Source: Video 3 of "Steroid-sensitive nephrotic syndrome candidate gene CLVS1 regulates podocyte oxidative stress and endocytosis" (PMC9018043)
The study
The authors found a CLVS1 variant in a family with steroid-sensitive nephrotic syndrome, and test what the gene does in zebrafish and in cultured human podocytes, a cell type of the kidney filtration barrier.

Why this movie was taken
It belongs to a set of three (control, CLVS1 knockout, steroid-treated CLVS1 knockout) used to follow cell death during serum starvation. By its number and the supplement list, this one shows conditionally immortalized human podocytes with CRISPR/Cas9 CLVS1 knockout, given 1 µM dexamethasone (a corticosteroid) in serum-free medium; no label in the frames confirms the condition. Single panel: bright-field (grey) overlaid with green (NucView, a substrate that fluoresces when cleaved by active caspase-3, reporting apoptosis) and red (propidium iodide, marking late apoptotic and necrotic cells). Overlap of the two looks yellow. Images were taken every 2 h; the methods say for 48 h, the results describe 72 h; no clock is printed. Scale bar 1000 µm.

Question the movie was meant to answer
How many cells become caspase-3 or propidium iodide positive over time under this treatment, and when?

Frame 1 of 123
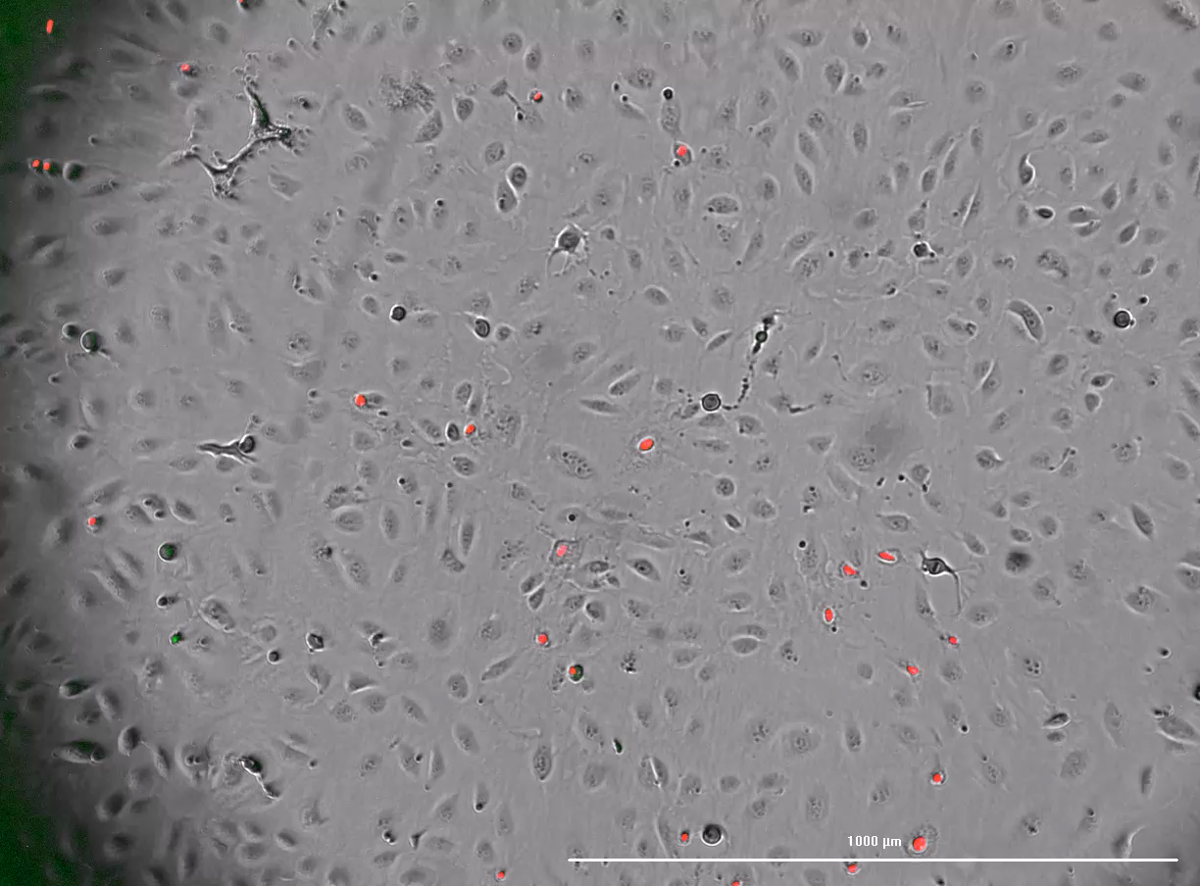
These are human podocytes, cells that in the kidney wrap glomerular capillaries with interlocking foot processes and, being largely unable to divide, are poorly replaced when lost. In this dish they form a near-continuous sheet of flat cells, without that architecture. By its listing, the cells lack CLVS1, whose protein is known from other work to bind phosphoinositides and act in clathrin-linked endosomal and lysosomal trafficking. Serum withdrawal removes growth-factor survival signals, while dexamethasone acts through the glucocorticoid receptor; the experiment asks how much death proceeds under both. NucView reports caspase-3 activity, and propidium iodide enters nuclei only after the plasma membrane fails.

Most cells are still alive, attached and spread, with nuclei that exclude propidium iodide. Roughly two dozen have already lost membrane integrity, whereas only a few compact or rounded cells carry clear NucView signal, one of them apparently with both dyes. These propidium iodide-positive cells may have died during handling or early starvation, by necrosis or by apoptosis whose caspase phase has passed; one frame cannot separate these. Other rounded, unlabelled cells may be detaching, dividing or about to die. The diffuse NucView-channel haze at the dark margin is probably background, not caspase activity.

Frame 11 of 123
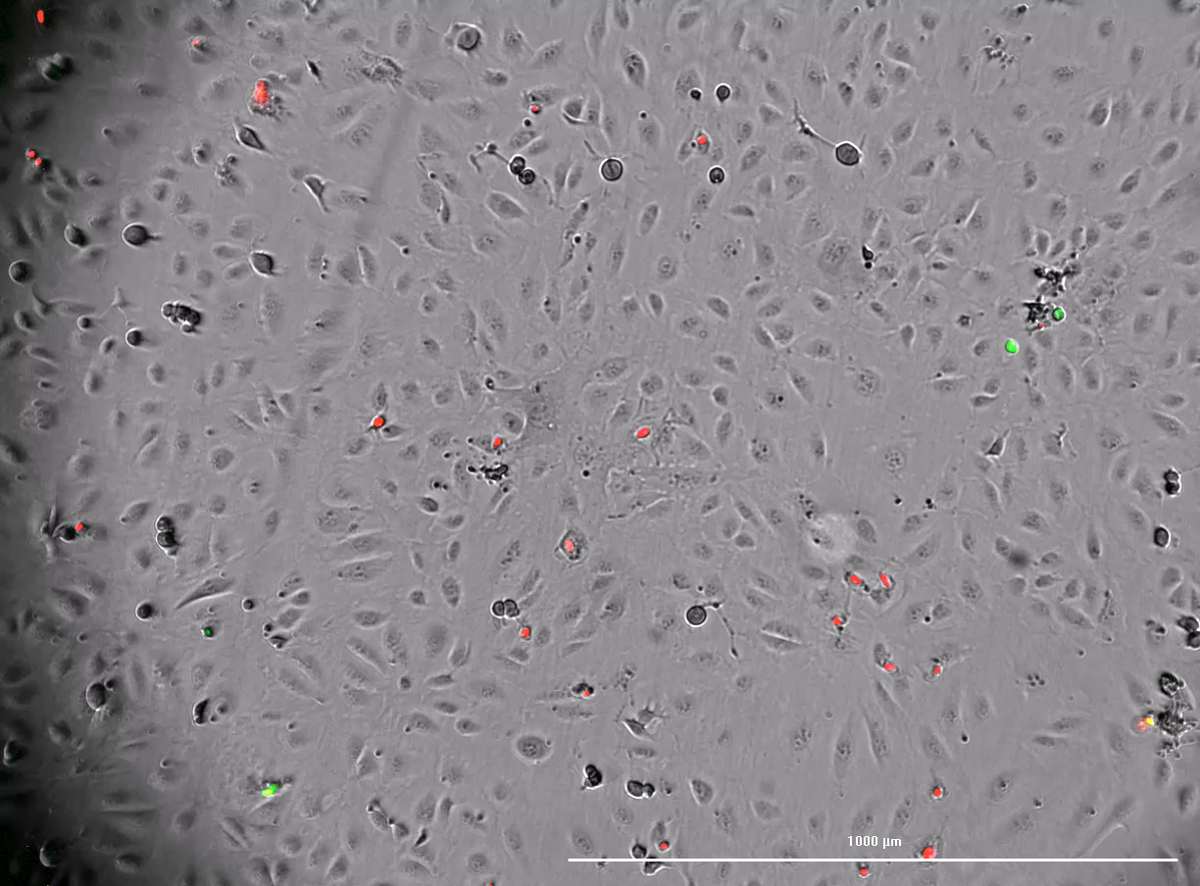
Individual podocytes are now entering and completing apoptosis while the sheet stays largely intact. One retracted, branched cell near the dim edge shows the whole sequence: it gains NucView signal, shrinks into a blebbed remnant positive for both dyes, then keeps propidium iodide with little NucView left. So caspase-3 acted before its membrane failed, within about three imaging intervals (roughly 6 h at the stated spacing). A second cell, at the opposite edge, goes from NucView to both dyes. This supports the earlier idea that some cells positive only for propidium iodide are late apoptotic, though not that all are.

Only a few other cells newly activate caspase-3, two of them beside a blebbed cluster, and most of the original propidium iodide-positive nuclei simply persist. More cells have rounded up or blebbed without either dye. Blebbed ones are probably early in death. Some smooth spheres instead carry a dark bar across the middle, a metaphase plate, so cells of this immortalized line are still dividing without serum. Labelled objects rise only from 25 to 28 here, against 15 to 22 in the companion control and 34 to 45 in the untreated knockout, too small a difference to credit to CLVS1 loss or dexamethasone.

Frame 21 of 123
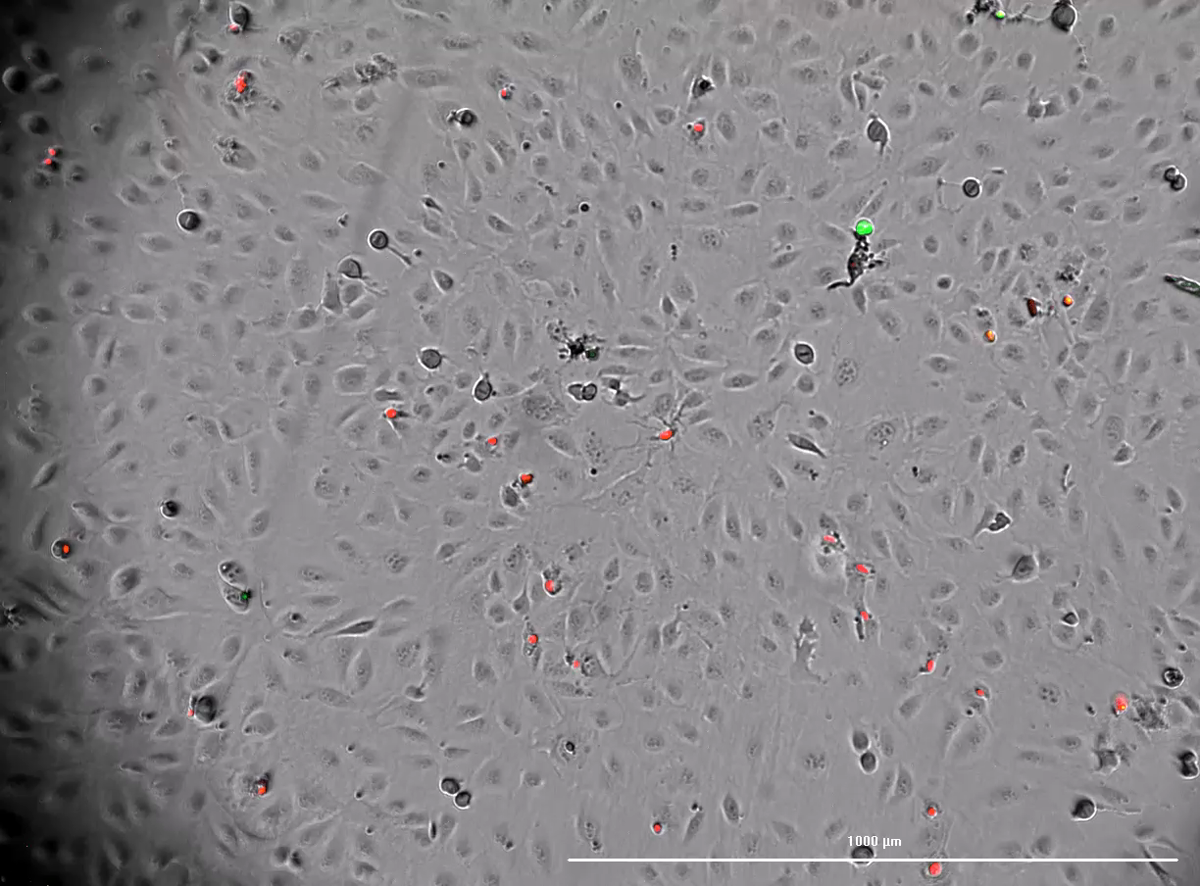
Apoptosis continues cell by cell, and each death moves quickly from caspase activity to membrane failure. Cells positive for NucView alone at the last note, beside the blebbed cluster and near the dim margin, now carry both dyes or mainly propidium iodide. Near that margin, another cell activates caspase-3, then takes up propidium iodide and loses most NucView signal, all within about three imaging steps (roughly 6 h at the stated spacing). Since NucView-positive cells convert this fast, they mark recent deaths, while propidium iodide-positive nuclei accumulate.

Blebbing can precede detectable caspase signal: one podocyte retracts and blebs unlabelled, then a NucView-positive body appears on it. Some smooth round cells take another path: they show a metaphase plate, and by the next image flat, spread, unlabelled cells occupy the spot, so podocytes keep dividing in the starved sheet. Other spheres vanish without either dye or a visible plate, by division, respreading or perhaps detachment. A small, persistent NucView-positive speck stays with a moving cell, perhaps as an attached or engulfed apoptotic fragment. The sheet remains nearly continuous.

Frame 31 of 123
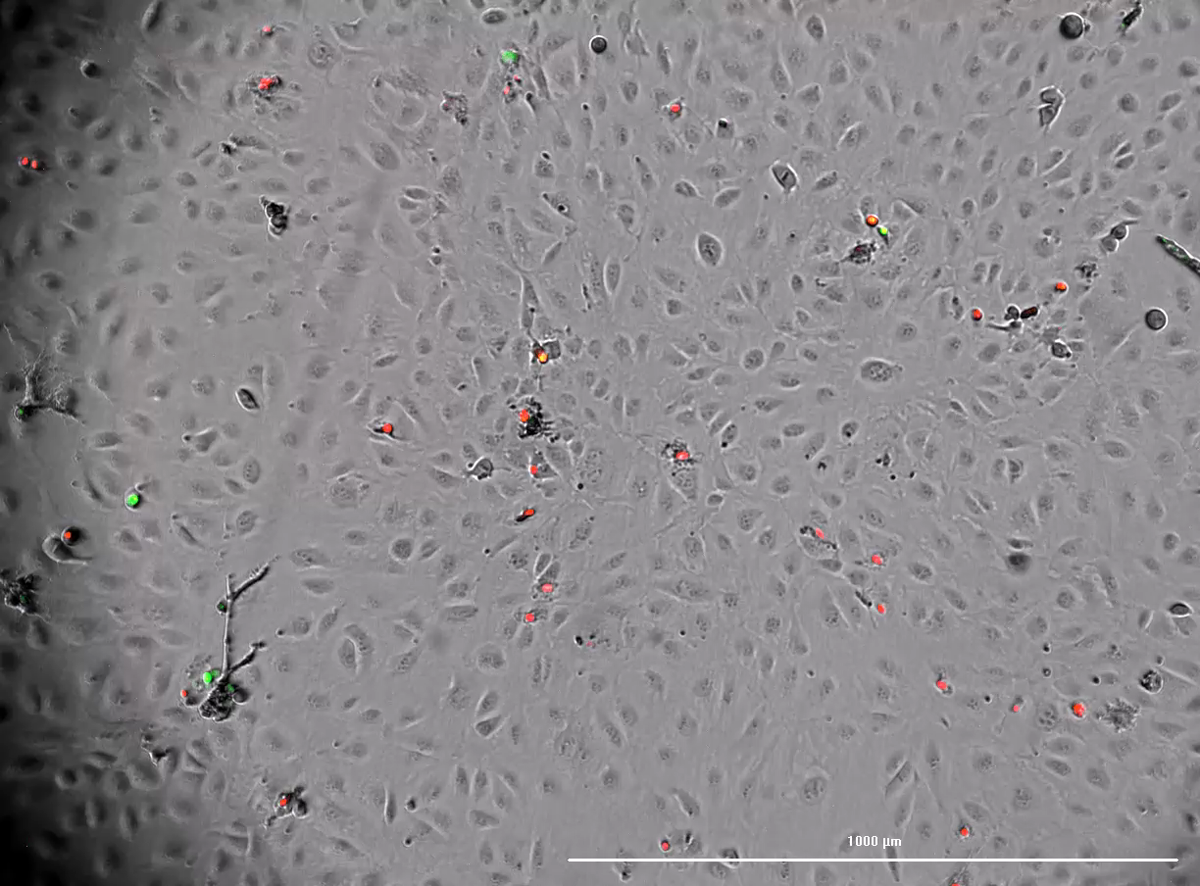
Apoptosis keeps claiming single podocytes, and several now run the sequence close together. The NucView-positive sphere on the branched, blebbed cell takes up propidium iodide by the next image, so its membrane fails within about 2 h of the first NucView-only view. Near the centre, a cell blebs and activates caspase-3, then is mainly propidium iodide-positive by the next image too. The blebbed cluster beside it, unlabelled for at least two earlier images, carries a weak NucView spot that brightens and then gains propidium iodide. Blebbing therefore can precede detectable caspase signal by about 4 h, perhaps because NucView needs time to accumulate.

Near the dim margin, one cell stretches a long process, then collapses into branched, blebbed remains with a bright NucView-positive body. The faint speck followed earlier now lies on this process, so an attached fragment seems likelier than an engulfed one.

Most smooth round cells disappear within one image without leaving propidium iodide-positive nuclei or gaps. Those with a metaphase plate give way to close pairs of flat cells, so division accounts for at least some of them. Propidium iodide-positive nuclei rise only slightly, and most cells survive.

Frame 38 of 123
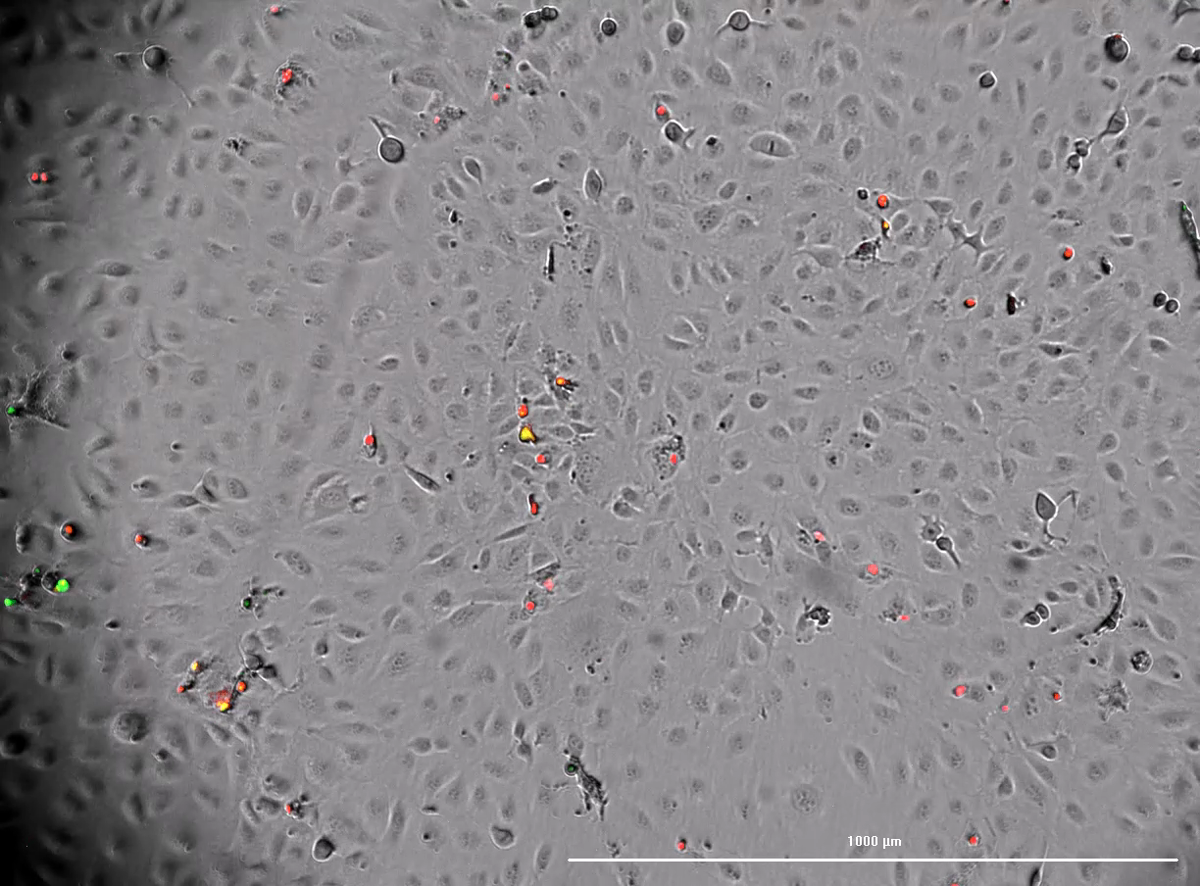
Several podocytes already retracted and blebbing now complete apoptosis, with membrane failure following detectable caspase-3 activity by about one imaging step (roughly 2 h at the stated spacing). The branched remains near the dim margin and the blebs beside a propidium iodide-positive nucleus near the centre become strongly NucView-positive, then take up propidium iodide by the next image. The long process breaks up, and one piece keeps weak NucView signal without propidium iodide, probably a sealed apoptotic body containing DNA.

As propidium iodide enters, NucView signal falls sharply. Both dyes bind DNA, so displacement or energy transfer may contribute; the fade need not mean caspase activity has ended, as I implied earlier. One blebbed cell gains propidium iodide without a NucView stage being seen, perhaps because it passed between images.

Blebbed cells at the dim margin and near the lower edge gain NucView signal next. More smooth spheres and round pairs appear, some tethered by thin processes, consistent with division. The sheet remains largely continuous.

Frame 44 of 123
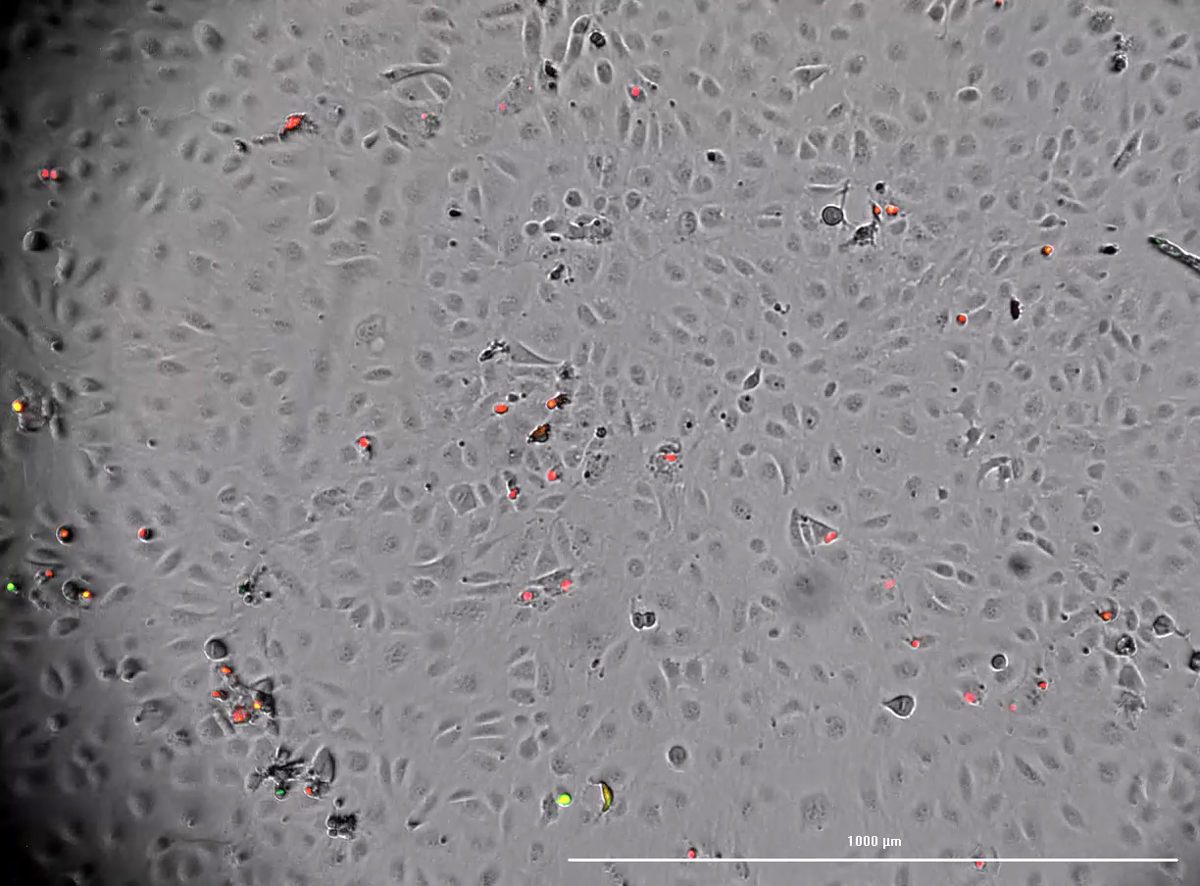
Apoptosis now carries several of the newly NucView-positive podocytes through to membrane failure, but not all at the same pace. The blebbed cell near the lower edge goes from faint signal to two brightly NucView-positive bodies, and by the next image both also carry propidium iodide, apparently as separate fragments. At the dim margin, two bodies positive only for NucView acquire propidium iodide within one imaging step. A neighbouring body and a nearby blebbed cell stay NucView-positive without it throughout, so the roughly 2 h delay is not universal; weak or partial caspase activation, or fragments that resealed, could explain this.

New deaths still begin with blebbing: a branched cell collapses beside a propidium iodide-positive corpse and gains NucView signal one image later. Far from the dim margin, a cell that had contracted to a dark strand shows only a small, weak NucView spot before propidium iodide fills its rounded remnant by the next image, so a brief or weak caspase stage is easy to miss.

Smooth spheres come and go unlabelled, and a new round pair fits division. The sheet remains largely continuous, so most cells survive.

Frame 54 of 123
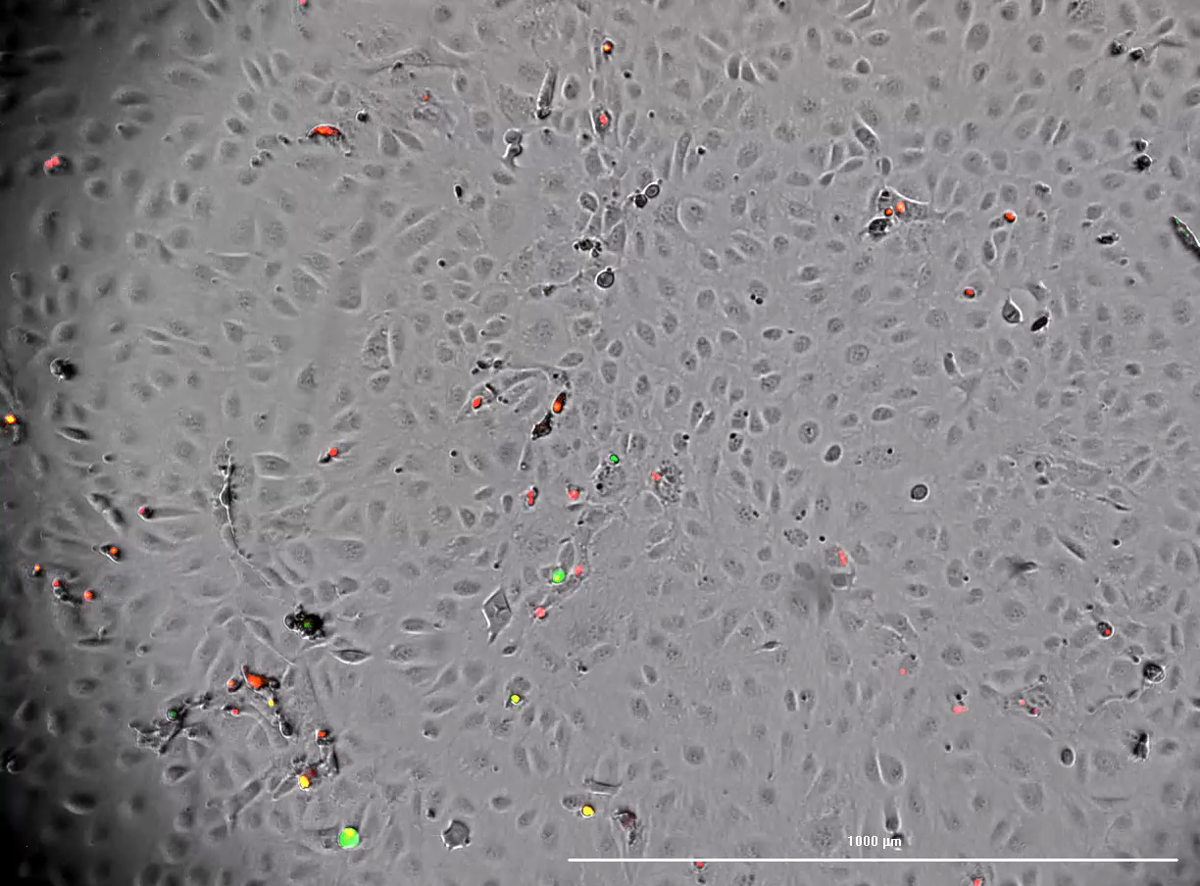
More podocytes activate caspase-3 over this interval of about 6 h at the stated spacing, and most deaths still run from blebbing to NucView signal to membrane failure. The branched, blebbed cell near the lower dim margin brightens strongly with NucView and carries both dyes one image later. A blebbed cell farther inward does the same. Nearby, where an unlabelled blebbed cell stood, a sphere becomes brightly NucView-positive and still largely excludes propidium iodide an image later.

The slow NucView-only body at the dim margin finally takes up propidium iodide, so its membrane failure was delayed rather than avoided, which weakens resealing as the explanation. The blebbed cell near it stays only weakly NucView-positive.

New NucView-positive bodies appear beside older corpses near the centre. Local clustering might reflect shared stress, but chance or cell drift could also explain it. One retracted cell now trails a long, beaded process without either dye. Most of the sheet remains attached, spread and unlabelled.

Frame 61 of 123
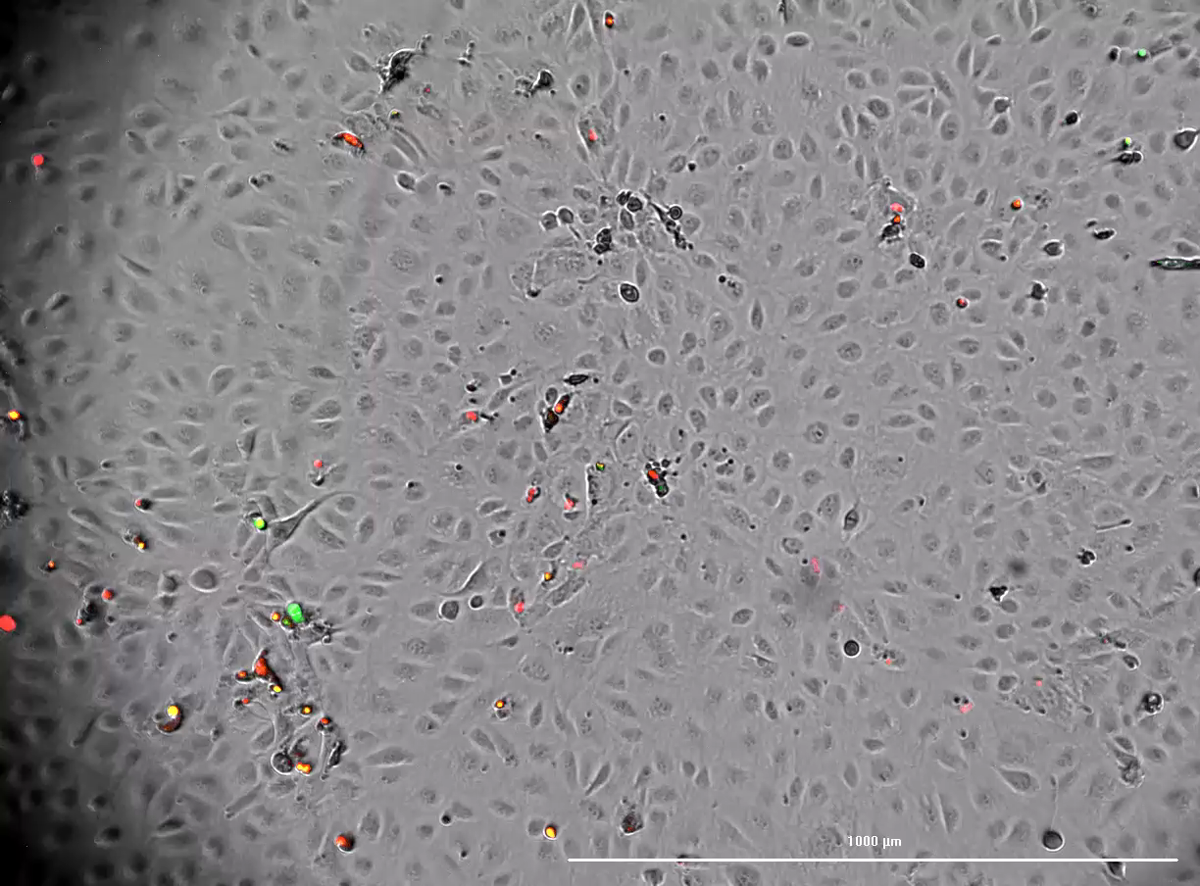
Podocytes at an early stage of apoptosis now move through to membrane failure, while new cells begin dying behind them. The recently collapsed, branched cell near the dim margin, at first weakly NucView-positive, brightens without propidium iodide, then condenses to a crescent carrying both dyes, about two imaging steps (roughly 4 h) after its caspase signal was first seen.

The dark blebbed cell nearby, whose site has shown only weak NucView signal for many hours, breaks into bodies at different stages. Some carry both dyes, so membrane failure there was delayed rather than avoided, while a large one stays brightly NucView-positive without propidium iodide. It may be a sealed fragment or a second dying cell. The bright sphere near the lower edge converts as before, over about two imaging steps.

The beaded-process cell collapses, activates caspase-3 and begins to take up propidium iodide, so its thinning was early death. Near the centre, a cell collapses into blebs around an older corpse. Blebbed cells at the far upper edge become NucView-positive, so death is not confined to the dim margin. Most of the sheet remains spread and unlabelled.

